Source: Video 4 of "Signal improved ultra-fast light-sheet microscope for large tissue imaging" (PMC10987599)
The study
The authors build a light-sheet microscope that sweeps two light-sheet foci in step with the two rolling shutters of the camera, and test it on cleared mouse tissues and on living zebrafish larvae held in water-based medium.

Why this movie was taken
It is the live, uninjured whole-larva example; other movies follow larvae after a tail cut. The fish is Tg(6xNFKB:EGFP), in which cells make EGFP when NF-kB, a transcription factor involved in inflammation, immune responses and cell survival, binds the reporter's promoter. The signal is shown in blue to white, presumably brighter where there is more EGFP. Larvae were treated with phenylthiourea to prevent melanin, anaesthetised with tricaine at 72 hours post fertilization, and mounted in 1.5% agarose inside a clear plastic tube. The whole fish was imaged every 30 min over 15 h. The movie opens with a title card; the first and last usable frames show no clock or scale bar, only x and y axes.

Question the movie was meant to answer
Where in an uninjured larva is the NF-kB reporter on, and do its brightness and the positions of EGFP-positive cells change or stay the same over time?

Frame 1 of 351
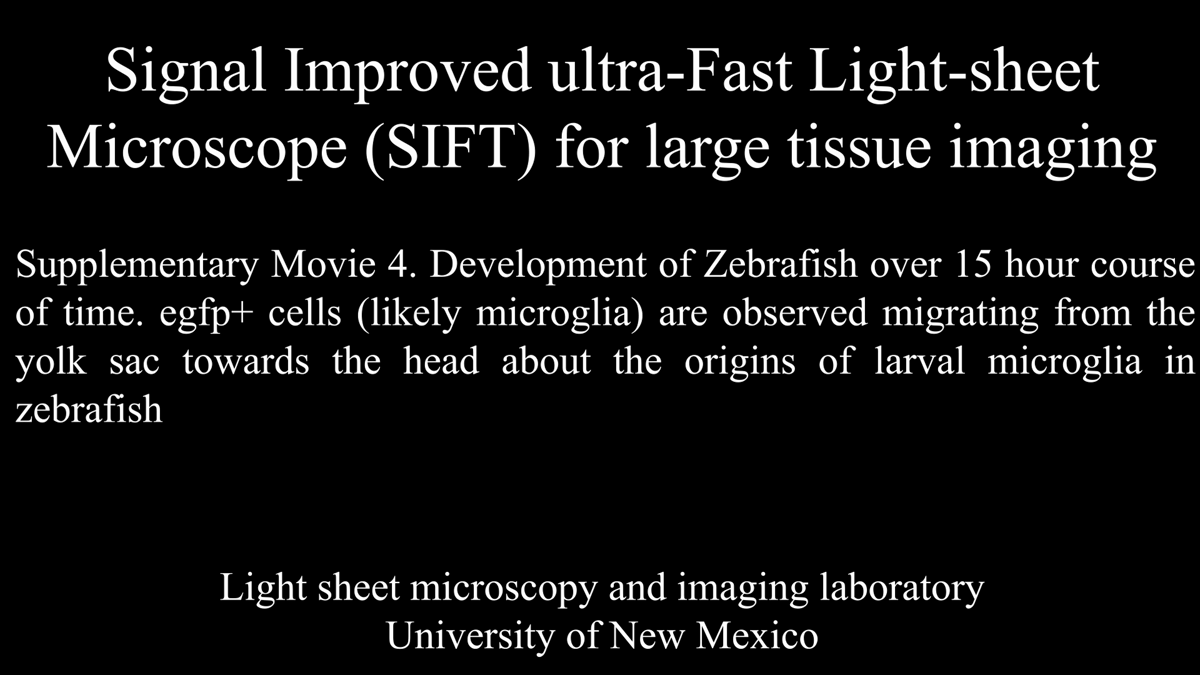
The system is a living, uninjured zebrafish larva, about three days old when anaesthetised, whose cells report NF-kB activity. In most resting cells, IkB proteins hold NF-kB in the cytoplasm. Cytokine, microbial or developmental signals activate the IKK kinase, IkB is destroyed, and NF-kB enters the nucleus, where here it binds the six sites driving EGFP. Because EGFP must be made and mature, and then persists for hours, brightness reflects recent accumulated NF-kB activity and lags behind both its onset and its loss.

The experiment asks where this pathway runs without a wound, and whether EGFP-positive cells stay put or travel over 15 h. In other zebrafish work, early macrophages spread over the yolk, and some enter the brain, drawn partly by dying neurons and by Il34 acting through Csf1r, to become microglia. Much of that colonisation is already under way by 72 hours. The card says EGFP-positive cells, "likely microglia", migrate from yolk sac to head, but the reporter marks a pathway, not a lineage, so other leukocytes or stationary epithelial and sensory cells could also carry EGFP.

No tissue is visible yet, so the larva's starting state is unknown and the migration remains the authors' claim to test.

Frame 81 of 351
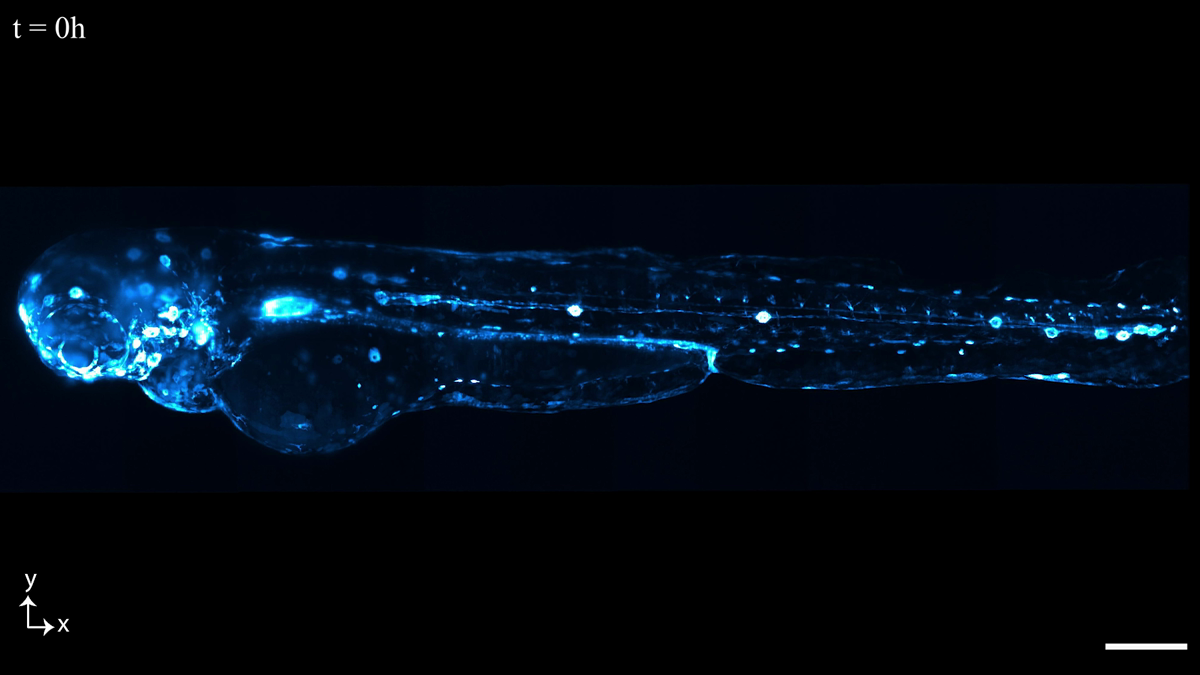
The uninjured larva starts with NF-kB transcription already active in many tissues, so its baseline is patterned rather than silent. At 0 h, EGFP is strongest around the eye and in the jaw and pharyngeal region. It also fills an elongated organ above the front of the yolk, probably the developing swim bladder, and marks a tract along the gut or pronephric duct that ends brightly at the vent. Many of these epithelia face the outside, but constitutive signal here could reflect development or cell survival as much as microbial sensing.

Compact, often ring-like clusters dot the head, flank midline and tail. Their spacing fits lateral-line neuromasts, sensory organs known from other work to express this reporter, so they should not be counted as microglia. Smaller scattered cells over the yolk and in the ventral tail could be leukocytes. The yolk holds few bright cells, and a single time point cannot show migration.

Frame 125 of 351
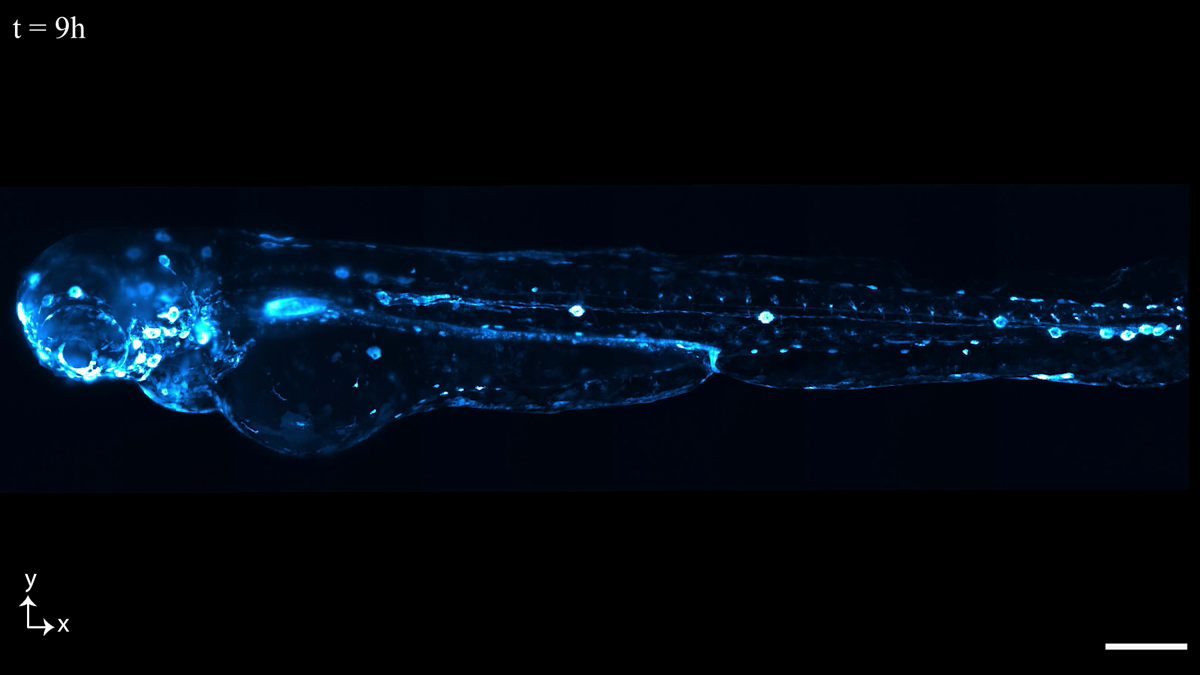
Over nine hours, two kinds of EGFP-positive cells separate by behaviour. The compact clusters on the head, flank and tail keep their order and nearly their positions, which supports neuromasts: epithelial sensory organs anchored in the skin, with sustained reporter expression. Over the yolk, slender or branched cells appear in new places and change outline between samples, while compact ones sprout short processes. That remodelling fits macrophages, which probably crawl by actin-driven protrusion between the yolk and skin. The sightings do not join into a track from yolk to head, and the head gains no obvious new cells, so the movie shows local crawling rather than demonstrated brain colonisation.

The putative swim bladder lengthens by roughly 15%, mostly at its rear, while it gradually dims; the neuromasts and jaw stay bright. In other work this organ is in its growth phase from 48 h until about 4.5 days, before it inflates (PMC2820434), so spreading cells may be diluting EGFP they already hold. Falling NF-kB activity or bleaching could add to the dimming, because saturation could hide losses in brighter tissues. No body-wide NF-kB rise suggests that mounting has not provoked a strong systemic inflammatory response.

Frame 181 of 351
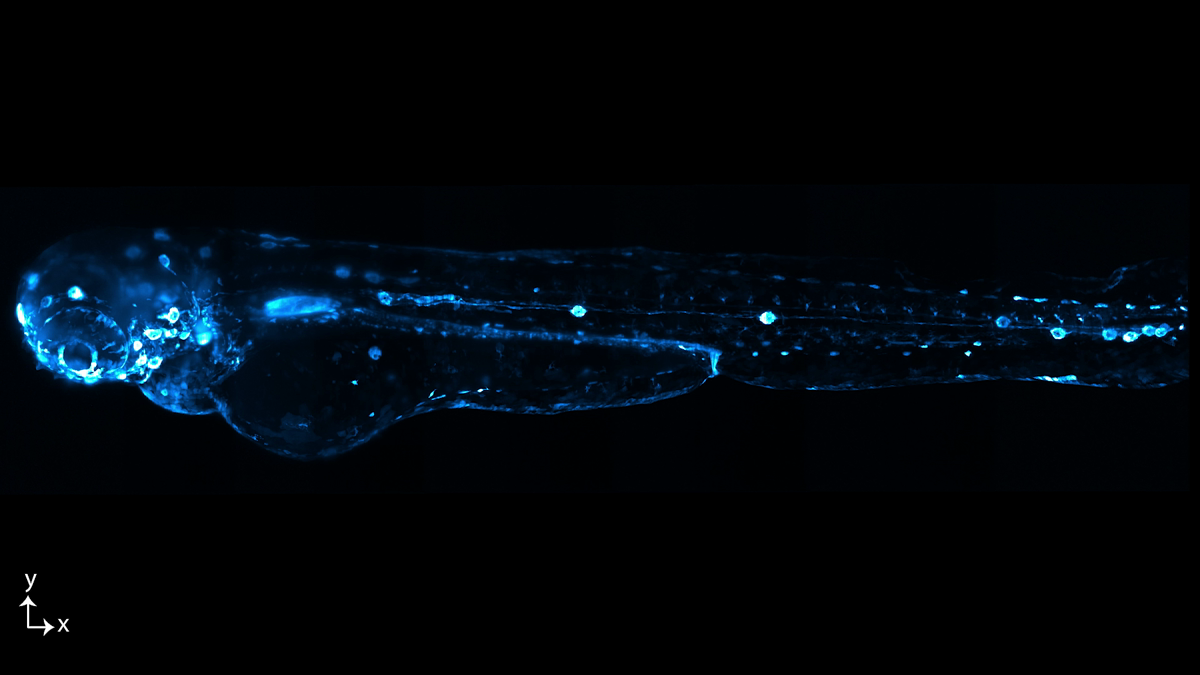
The larva keeps its NF-kB pattern largely unchanged to at least 14 h, with no new tissue switching on and no wave of cells leaving the yolk. Neuromasts hold their order and EGFP; those on the tail end only marginally farther from the head, through slight growth or drift. Thin strands joining the flank clusters are probably interneuromast cells, left between the organs by the migrating lateral-line primordium.

Over the yolk, the slender cell seen at 9 h bunches up and climbs higher, toward the back, by 10 h. From 11 h only faint traces remain higher up, and a small branched cell appears briefly at 14 h, perhaps the same one. It may have moved deeper or crawled out of the imaged layer. The compact cell that had sprouted processes stays in nearly the same place, rounding and reshaping, as a resident macrophage might while probing its surroundings. Near the yolk extension, a rounded cell becomes a tilted spindle by 11 h. None supplies a track to the head.

The swim bladder now looks longer, streaked and sharper-edged, perhaps as its epithelium becomes better organised around a lumen. The late whole-body dimming coincides with a darker background, so it probably reflects display rather than falling NF-kB activity.

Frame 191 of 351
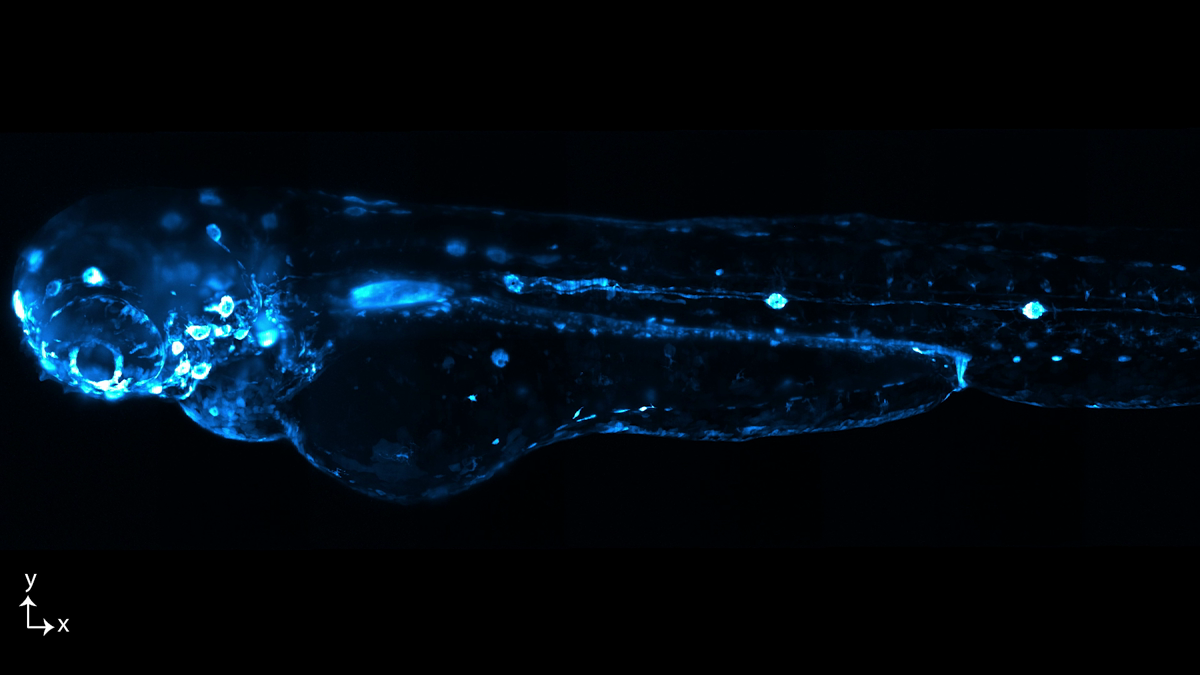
The larva shows no biological change here. Flank neuromasts, swim bladder, vent and the small cells over the yolk all spread apart in the same proportion, as magnification would produce, so none of this is growth or migration. Even the yolk cells, the likeliest to crawl, hold their shapes and relative positions, suggesting a single time point.

The closer view does clarify where NF-kB has been active. Several organs between eye and gill region form bright rings around darker centres. In neuromasts, mantle and support cells surround central hair cells. In other zebrafish work an NF-kB:EGFP reporter marks mainly the outermost mantle cells, where the pathway helps keep a stem-cell reserve (PMC12190914). The rings here fit that pattern, though projection could contribute. A ring behind the eye trails a thin strand, as a head lateral-line organ might.

The rounded body over the yolk, distinct from the smaller compact cell that sprouts processes, looks mottled and lobed and is nearly neuromast-sized. It could be a small cell cluster or one vacuolated cell.

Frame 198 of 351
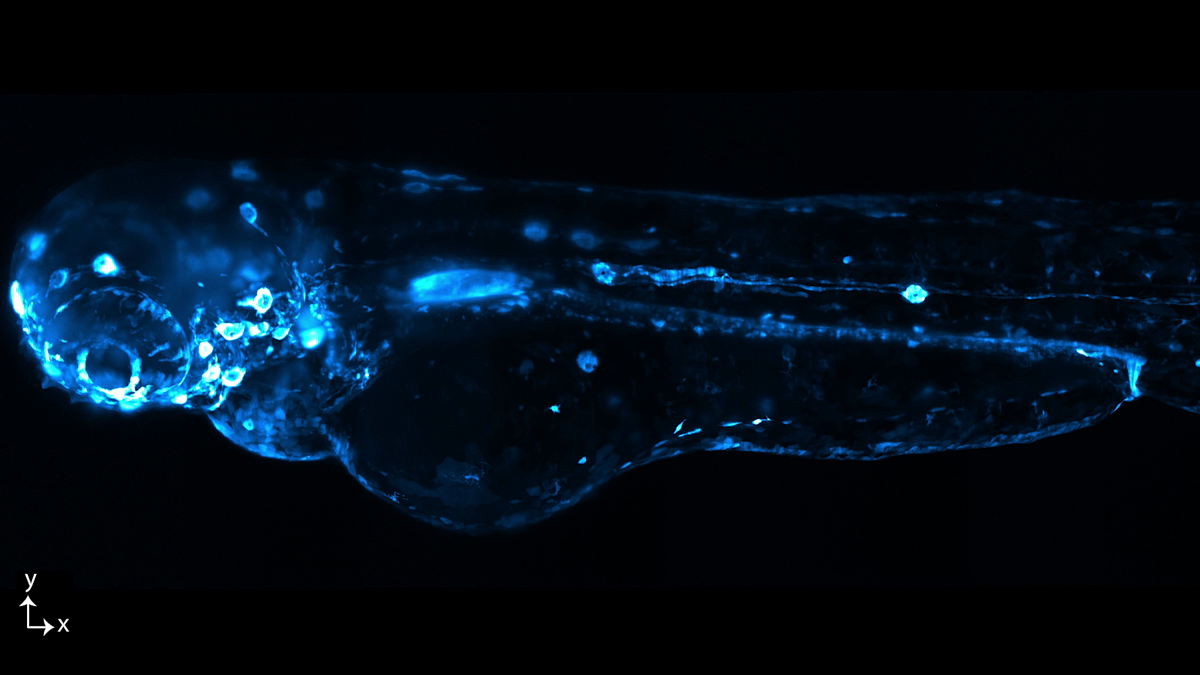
The larva again shows no biological change: neuromasts, vent and yolk cells all spread from the head by the same factor, as continued magnification of one time point would produce. The star-shaped yolk cell keeps its short points and the lobed body its notch, so neither is crawling here, and this interval cannot test migration to the head.

The enlargement does show how unevenly neighbouring cells have used NF-kB. Over the heart region, strongly and weakly EGFP-positive cells form a patchwork, probably in the skin or pericardial lining. Such variation could come from cell-to-cell differences in NF-kB activation, EGFP turnover or transgene silencing.

On the flank, strands trailing from the first neuromast widen into a thick cellular cord, with a thinner strand running just below it toward the next neuromast. The thin strand fits interneuromast cells. The cord is too thick for these alone and may be a second lateral-line primordium, which in other work migrates over the first line and pushes its interneuromast cells ventrally (PMC9285731); a proliferating stretch of interneuromast cells would be the alternative. Small EGFP-positive clumps beneath and behind the swim bladder may be gut or pancreatic cells, but position alone cannot identify them.

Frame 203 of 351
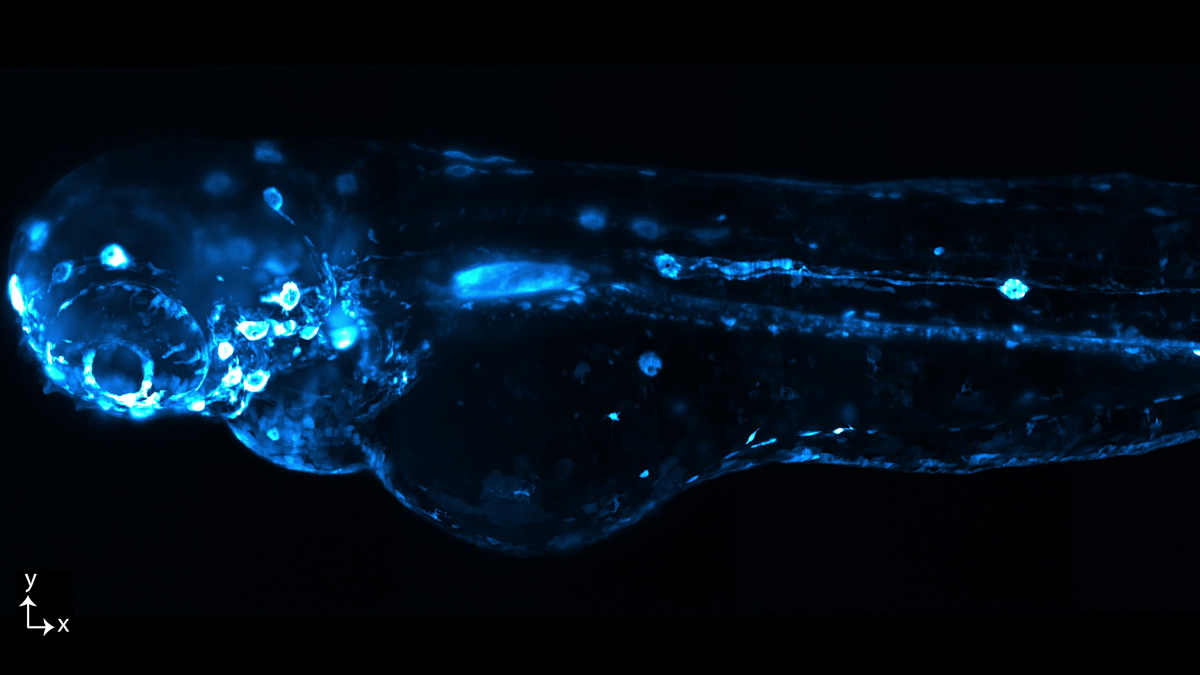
The larva shows no biological change here: flank neuromasts and yolk cells separate by the same roughly one-tenth, so this is still enlargement of apparently one time point. The star-shaped yolk cell, the compact cell below it and the lobed body keep their outlines and relative spacing, so the interval adds no evidence for or against migration toward the head.

The closer view does separate two kinds of EGFP-positive cell over the yolk. Broad, faint patches near its lower surface have the flat, angular outlines expected of epithelium, probably skin cells with weak or past NF-kB activity. Much brighter spindle-shaped cells lie where the yolk narrows into its extension. Their elongated form would suit leukocytes squeezed between yolk and skin, but vessel-lining or other stromal cells could look alike. Only movement across successive time points could support a leukocyte identity, and even that would not establish them as microglial precursors.

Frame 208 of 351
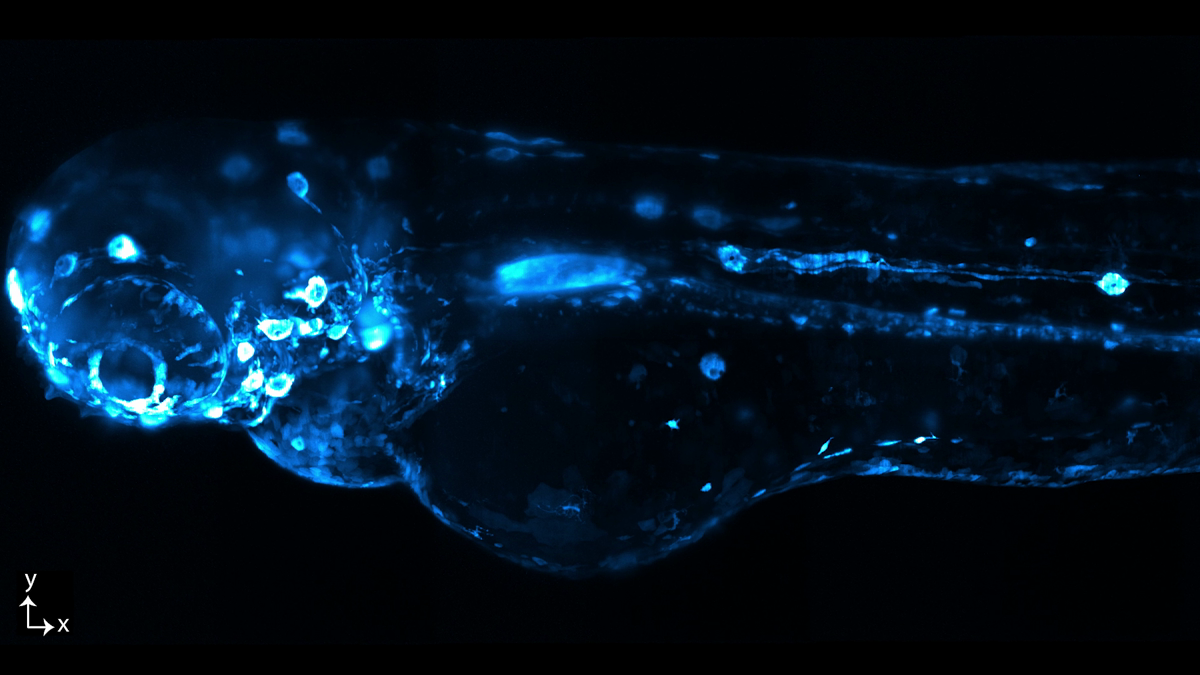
The larva shows no biological change in this interval. The first two flank neuromasts, the swim bladder and the star-shaped yolk cell all move away from the snout by about one-tenth while keeping their shapes, so this is still enlargement of what appears to be one time point. It says nothing further about migration.

The closer view does show how mixed the EGFP-positive tissue between gill region and yolk is. The ringed organ behind the eye sends its thin, beaded strand back into a meshwork of small cells, which fits cells strung along a head lateral line. Beneath lies a larger rounded body, much brighter below than above, perhaps two tissues overlapping in depth. Branched and granular cells continue from it toward the front of the yolk. Leukocytes are possible there, but so are cells of skin, pectoral fin base or large veins, so this dense signal cannot be counted as microglia arriving from the yolk.

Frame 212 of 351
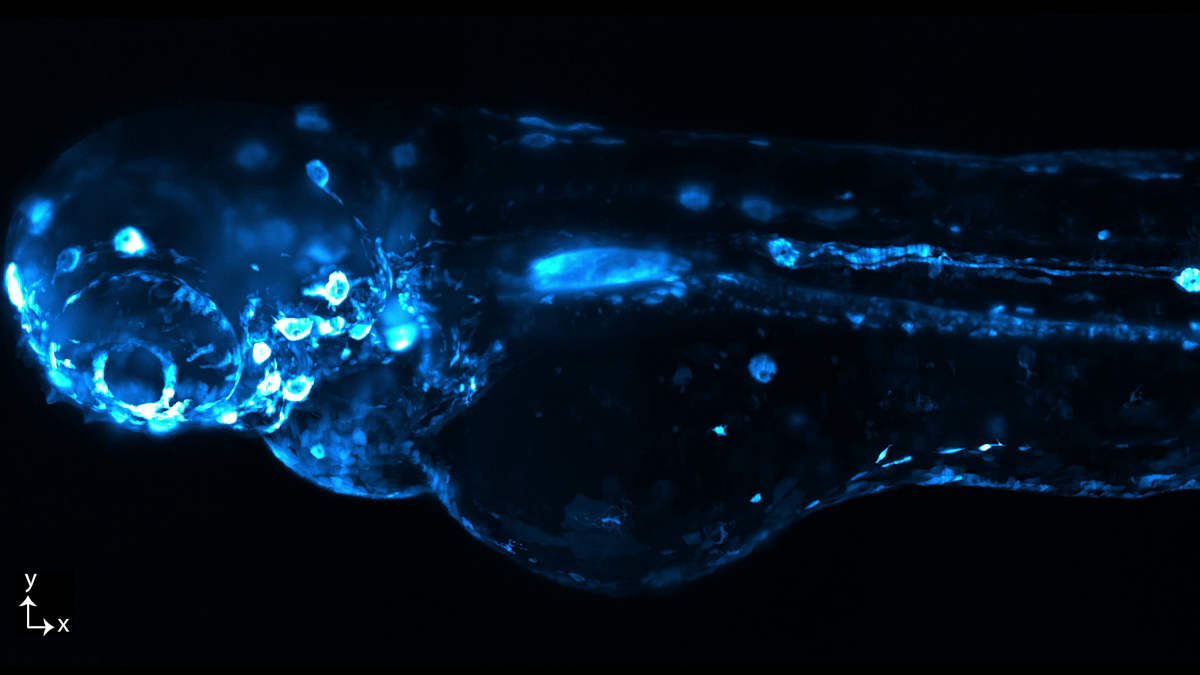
The larva shows no biological change: both flank neuromasts, the star-shaped yolk cell and the compact cell below it move away from the snout by the same 7% or so and keep their shapes. This is still enlargement of apparently one time point, with no test of migration.

The closer view suggests that the swim bladder region contains more than one EGFP-positive tissue. The main body is a smooth sac with faint lengthwise streaks, while separate leaf-shaped cells lie along its lower rear edge. These might be outer mesenchyme, gut or pancreatic cells, each with its own NF-kB history.

The first flank neuromast has a small dark spot near its centre, consistent with weak reporter expression in hair cells or a gap where their tips gather. The lobed yolk body has a rounder, off-centre dark spot, so a vacuole or a weakly expressing cell remains possible; its identity is still unsettled.

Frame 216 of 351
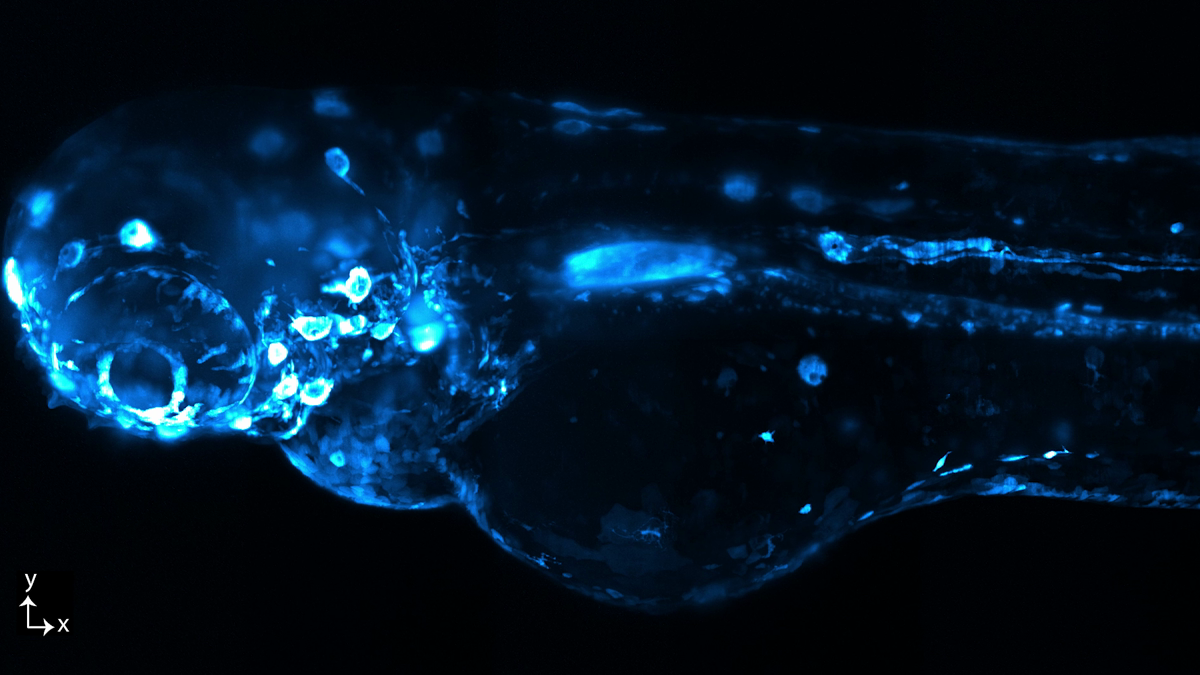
The larva shows no biological change here. The first flank neuromast, lobed yolk body, star-shaped cell and compact cell below it all move away from the snout by the same 6–7% and keep their shapes, so this is still enlargement of apparently one time point, and migration remains untested.

The closer view does show contrasting EGFP-positive forms low on the yolk. A faint, flat, angular patch is about twice as wide as the lobed body, so it is probably several adjoining skin cells rather than one. Their similar weak signal could reflect shared ancestry or a local NF-kB stimulus. Across it lies a brighter structure with fine branches, and another branched, looped one sits farther back. These could be macrophages with extended processes, but sensory nerve endings in the skin would also look branched. The star-shaped cell has much shorter points, so these EGFP-positive structures may differ in type or in activity; shape alone cannot identify any as a microglial precursor.

